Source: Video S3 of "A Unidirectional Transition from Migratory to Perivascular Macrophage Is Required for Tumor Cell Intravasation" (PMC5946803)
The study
The authors label or deplete monocytes and macrophages in mice with MMTV-PyMT mammary tumours and follow where macrophages of different kinds are found in the tumour and how they behave over time.

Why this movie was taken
Liposomes carrying the red dye DiI, which are taken up by phagocytic cells, were injected into the tail vein of MacGreen PyMT mice. The tumour was filmed in the living, anaesthetised mouse about 2 days later by multiphoton microscopy through a surgical exposure. Red: DiI. Green: EGFP in Csf1r-expressing myeloid cells, including macrophages. Cyan: tumour (fluorescent tumour cells, probably eCFP). Dark blue: collagen fibres. Blood vessels are not listed as labelled in this movie. Single panel, 18 frames; frame interval, total duration and scale are not given.

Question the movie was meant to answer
Where are DiI-labelled cells at this time, are they also green, and how do they behave compared with the other Csf1r-expressing cells?

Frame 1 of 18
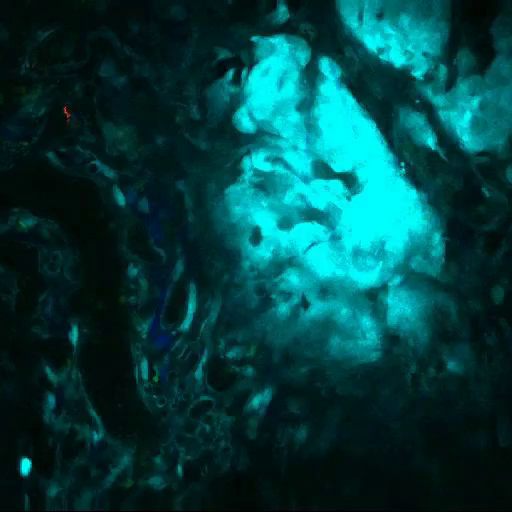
This is a living mammary carcinoma in which PyMT-driven tumour cells grow as packed nests, separated by stroma of collagen, vessels and myeloid cells. In such tumours, monocytes leave the blood and mature into Csf1r-expressing macrophages. Some settle along vessels, while others move among the tumour cells and can help them migrate. Liposomes injected into the blood should load DiI into phagocytes that can reach them, near leaky vessels or while still circulating. After two days, DiI therefore reports past uptake, and the movie asks whether those cells are also EGFP-positive, where they sit, and whether they stay put or roam.

At the start, tumour cells form a large, dense nest with others beyond it. Unlabelled gaps within the nest could hold host cells, capillaries or matrix. The neighbouring stroma contains a little collagen beside a broad, dark, branching channel, probably a large blood vessel, though no vessel label confirms it. DiI is clear only in one small, irregular streak in the stroma, outside the nests, with no obvious EGFP cell body around it, so its identity is open. EGFP is faint, limited to specks near the channel, and strong tumour fluorescence could hide dim myeloid cells inside the nests. One frame cannot show motility.

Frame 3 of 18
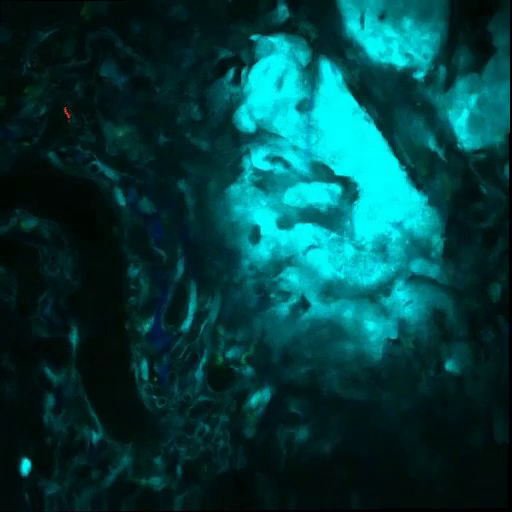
The DiI-bearing structure stays put in the stroma, with its streak keeping nearly the same place and shape across three frames. That fits dye held in a settled phagocyte, though lodged liposome debris would look the same, and there is still no clear EGFP body around it. EGFP-positive material, probably Csf1r-expressing myeloid cells, becomes slightly easier to see around a small rounded space at the nest's stromal edge, while the specks near the large channel fade. These signals are too dim to follow as individual cells, so they do not yet show migration.

Within the nest, the unlabelled gaps now join around an island of tumour cells. This appears abruptly between the second and third frames, while the nest's far border and neighbouring nests also change and the large channel holds its shape. The tumour has more likely shifted in depth, exposing another level of its folded architecture, than rearranged its cells. The joined gaps suggest a continuous stromal or capillary cleft rather than separate host cells.

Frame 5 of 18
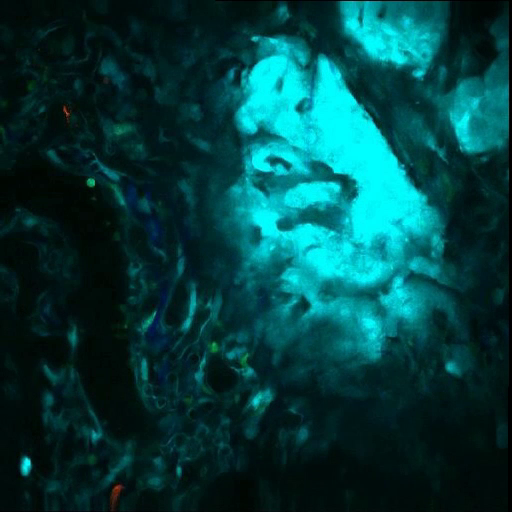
A round EGFP-positive cell now sits inside the large dark channel, close to its wall, where none was visible one frame earlier. A compact, rounded shape and a sudden arrival suit a leukocyte carried in by blood or briefly held on the endothelium, so this strengthens the reading of the channel as a vessel. A monocyte is likely, but Csf1r-EGFP mice also label neutrophils (PMC5834790). A similar spot lay further along the channel edge in the frame between, but I cannot tell whether it is the same cell. Two EGFP-positive cells become clear at the small rounded space. One keeps its place on the rim, as a settled macrophage would, while the other edges off the rim by roughly its own width in one step, so it may be starting to crawl.

The first DiI-bearing structure remains in place. A second, longer one appears in the stroma well away from the nests, first faintly and then strongly, but it lies across the edge of the field. It brightens with little advance of its tip, so rising into focus is likely, yet a cell entering from outside the field cannot be excluded, and the edge exaggerates its length. Neither DiI structure shows clear EGFP. The nest and its cleft are largely unchanged.

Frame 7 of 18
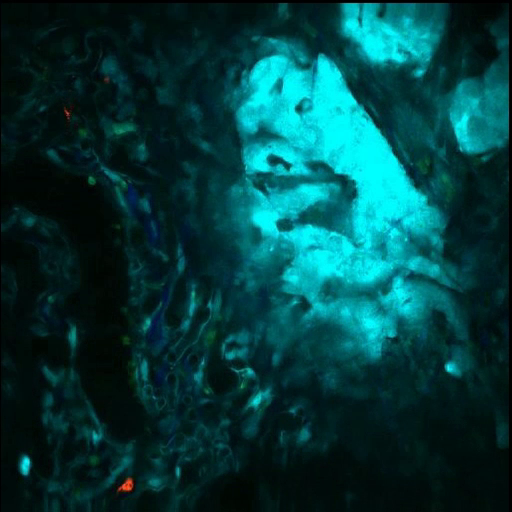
The second DiI-bearing structure now looks much more like a loaded phagocyte than debris. Over two frames its streak draws clear of the field edge and gives way to a bright, compact body with a short tail and small unstained patches, as expected if dye sits in the cytoplasm around a nucleus or vacuoles. The dye withdraws from the edge while a tumour-fluorescent cell nearby stays put. This suits a phagocyte crawling into view and drawing in its rear, but another depth of the same cell would look similar. The body also carries a weak signal in the EGFP channel, above its surroundings and not matched by the first DiI streak. That could be low Csf1r-driven EGFP, although bright DiI may leak into that channel. The first DiI streak stays in place, and a tiny third deposit becomes clearer nearby.

The round EGFP-positive cell holds its position inside the channel across all three frames while dimming. If blood is flowing there, the cell is probably attached to the wall rather than passing by. EGFP-positive cells also become faintly visible in the stroma along the nest's far border. The tumour island within the cleft fades as the gap beside it broadens, again more likely a depth shift than cell loss.

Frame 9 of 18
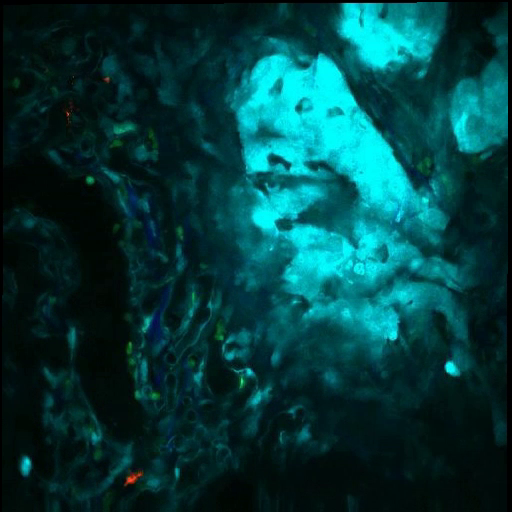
EGFP-positive, Csf1r-expressing cells now stand out as a perivascular population. Several line the nest-facing wall of the large channel, and others become clearer in the upper stroma and around the small rounded space. They brighten together while the tissue level keeps shifting, so a change in focus is likelier than recruitment or promoter induction. The round cell inside the channel still holds its place and is clear again, so its earlier dimming was not departure and wall attachment looks more likely. A second round cell appears near the channel's lower end for one frame only, perhaps passing or briefly held there.

The compact DiI-loaded cell stretches again and its bright part advances the same way across both steps, past a stationary tumour cell. This strengthens the case for crawling, though still without clear EGFP. The first DiI streak stays put but looks more granular, as vesicle-held dye would.

In the nest, rounded tumour cells and new gaps emerge as its far border changes, again probably a different depth.

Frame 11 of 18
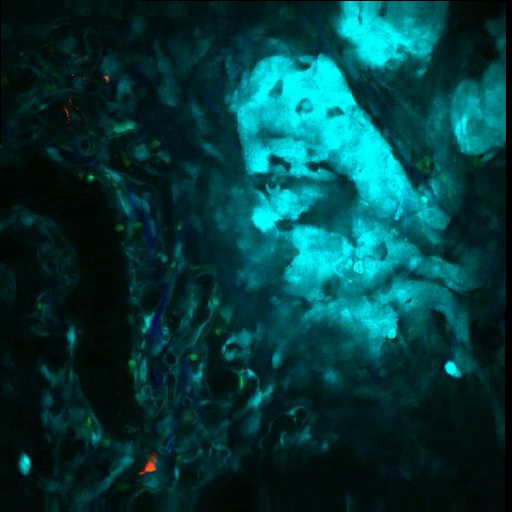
The compact DiI-loaded cell is most likely a crawling phagocyte. Over both steps its body advances in the same direction as before, by about one compact body length in all, while the nearby tumour cell barely moves. It changes from a slanted streak to a wedge with a narrow tail behind and a broader, fainter front, as expected if protrusion leads and the rear retracts. Its weak signal in the EGFP channel persists and is strongest in the body, so it may express Csf1r-EGFP at a low level. Leakage from bright dye could contribute, so its macrophage identity still rests mainly on uptake and behaviour.

A small, round DiI-positive body appears in the middle of the large channel for one frame, then is gone. It may be a labelled leukocyte or dye aggregate carried by flow, which further supports a vessel. Even where its dye is as bright as the crawling cell's, it lacks the extra EGFP-channel signal, which favours real EGFP in the crawling cell. The round EGFP-positive cell stays near the wall, though slightly smaller and dimmer.

Other EGFP-positive cells mostly keep their places at the far nest border and small rounded space. Several along the channel wall fade while one in nearby stroma brightens, more likely a depth change than migration. The first DiI streak now looks finely branched, weakening my vesicle reading and suggesting thin processes or dye-coated matrix.

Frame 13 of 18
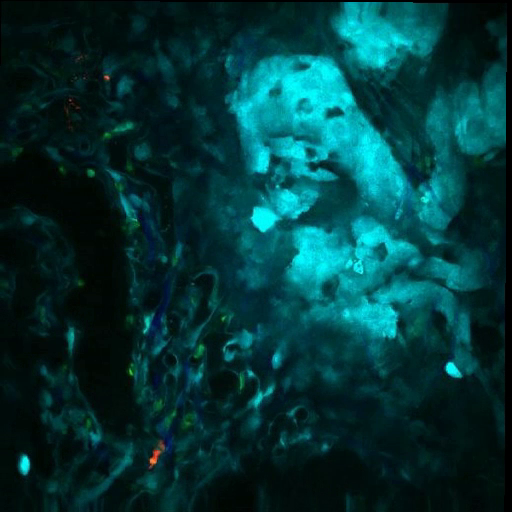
Crawling now extends beyond the DiI-loaded cell, as EGFP-positive cells in the stroma move in much the same direction. The DiI cell's dye first stays mainly in the wedge-shaped rear with a faint forward lobe, then spreads into a narrow, lumpy streak as the tail disappears. It advances past a stationary tumour-fluorescent cell, so a depth change alone is less likely. Its tip now meets the end of a collagen strand, which may guide it; in other breast tumours macrophages co-migrate with tumour cells along such fibres (PMC11563815). Just ahead, a thin EGFP-positive cell clears and shifts along the same strand. Two EGFP-positive cells between channel and nest also advance by a distance similar to the DiI cell's, while the one at the small rounded space stays fixed, which argues against tissue drift. These probably are Csf1r-expressing cells crawling through the stroma.

The round EGFP-positive cell is still at the channel wall. It becomes dim and angular in the middle frame, then round and bright again, and lies slightly closer to the wall, so prolonged attachment remains the likeliest reading. Other perivascular EGFP-positive cells remain.

The first DiI streak stays put but breaks into dots, reviving the vesicle reading. New gaps split the nest beside its cleft, mostly within one step and without cells visibly separating, again suggesting another depth.

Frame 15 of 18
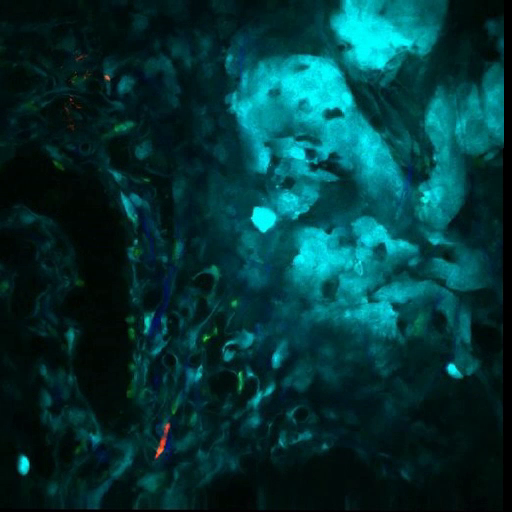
The DiI-loaded cell is behaving like a phagocyte migrating along a matrix track. It draws out from a lumpy streak into a smooth, slender spindle as it advances the same way over both steps, and it now lies beside the collagen strand its tip had reached. The neighbouring tumour cell stays put. This alignment supports contact guidance, though collagen and cell could both be following a vessel or tissue plane. The thin EGFP-positive cell just ahead moves further along the same line, mainly in the first step, as the DiI front closes on it. The weak EGFP-channel signal in the DiI cell itself remains hard to separate from its dye.

Two EGFP-positive cells in the stroma between channel and nest continue their earlier advance in roughly the same direction, each covering at least as much ground as the DiI cell, while the EGFP-positive cell at the small rounded space stays fixed. One becomes irregular and branched, the other more compact. Some Csf1r-expressing cells therefore probably crawl as fast as the DiI cell does here, although changing depth contributes to their shapes.

The round EGFP-positive cell at the channel wall fades and is no longer seen there, so it may have detached, crossed the wall or left focus. The first DiI deposit remains in place; a faint EGFP signal appears beside neighbouring DiI specks, without clear overlap. A new gap in the tumour island again suggests changing depth.

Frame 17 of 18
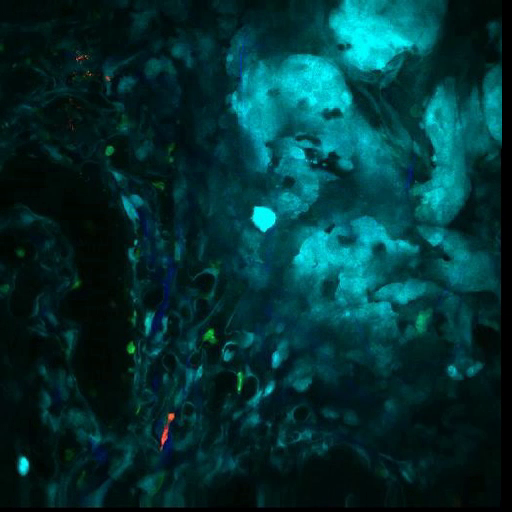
The DiI-loaded cell keeps crawling along the collagen, and its shape changes with the movement. Its front extends mainly in the first step, then nearly stalls and swells into a blunt lobe ahead of a narrow waist, while its rear moves forward in both steps. This looks like protrusion followed by rear retraction, perhaps as the front meets tighter matrix. The nearby tumour cell stays put. The thin EGFP-positive cell ahead fades and is no longer clear as the DiI front arrives, so contact is unproven; whether the DiI cell itself is weakly EGFP-positive stays open.

The branched EGFP-positive stromal cell rounds up and brightens, moving a little in the first step and then stopping, so its crawl of several frames has paused rather than been a brief shift. Its smaller neighbour, which had been moving ahead of it, disappears, by leaving focus or moving away. Rounded EGFP-positive cells stand out at the channel wall and, in the last step only, in the stroma near its upper end; recruitment or a depth change could explain these. Another clarifies beside the lower nest.

The first DiI deposits stay fixed. The large nest's far side dims without cells visibly leaving, probably another depth shift.

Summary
PyMT tumour cells form dense nests within a stroma of collagen, probable vessels and myeloid cells. Phagocytes that take up circulating liposomes retain DiI, so two days later it reports past uptake, while EGFP reports Csf1r promoter activity. Time can be given only as frames, and frame 18 repeats frame 17. One DiI-bearing structure stays fixed in the stroma from frame 1 and breaks into dots by frame 13. A second, clear by frame 5 at the field edge, becomes compact by frame 7 and then crawls persistently, advancing three to four compact body lengths by frame 17 as it lengthens into a spindle. It reaches collagen around frame 13 and follows it. EGFP-positive cells become clearer along the channel wall and in stroma, especially from frame 8. Many hold their places, but several in the stroma move the same way as the DiI cell: one over frames 9–16 before stopping, another clearly over frames 11–15, and a thin one along the collagen ahead of the DiI cell over frames 11–15. Changing depth probably explains much of the brightening and the nest's altered gaps, so neither recruitment nor tumour-cell loss is shown.

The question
The movie answers partly. Apart from one brief body inside the channel (frame 10), the clear DiI signals lie in stroma outside the dense nests, near the large channel or on its far side from them. Frames 5–17 show one DiI-loaded cell travelling directionally, while other deposits stay put. It moves more than the EGFP-positive cells fixed at the channel wall and small rounded space, but not more than the motile ones: over frames 11–15 two stromal EGFP-positive cells cover at least as much ground in about the same direction. Whether it is itself EGFP-positive is unresolved. It carries a weak EGFP-channel signal that the first deposit and the channel body largely lack, favouring low EGFP, but bright DiI may leak into that channel. One moving DiI cell cannot represent a population, and missing time and scale prevent a speed estimate.

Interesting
1. The DiI-loaded cell becomes a spindle along collagen behind a thin EGFP-positive cell moving the same way, and later swells at its front (frames 11–17). This could be shared contact guidance followed by tighter matrix. Crawling is likely; guidance is moderate. Volumetric imaging with collagen disruption would test it.

2. A round EGFP-positive cell stays at the channel wall through frames 5–13, fades in frame 14 and is gone by frame 15. By frame 17 a round cell lies in the stroma near the channel's upper end. Prolonged leukocyte arrest is likely if this is a vessel; exit is only a guess, because nothing links the two cells. A vessel dye, single-cell photoconversion and integrin blockade would help.

3. The fixed DiI streak becomes scattered dots (frames 9–17), suggesting vesicles in a resident phagocyte, dye-coated matrix or another focal level. Confidence is low. Lysosome and macrophage staining of the same site would distinguish these.

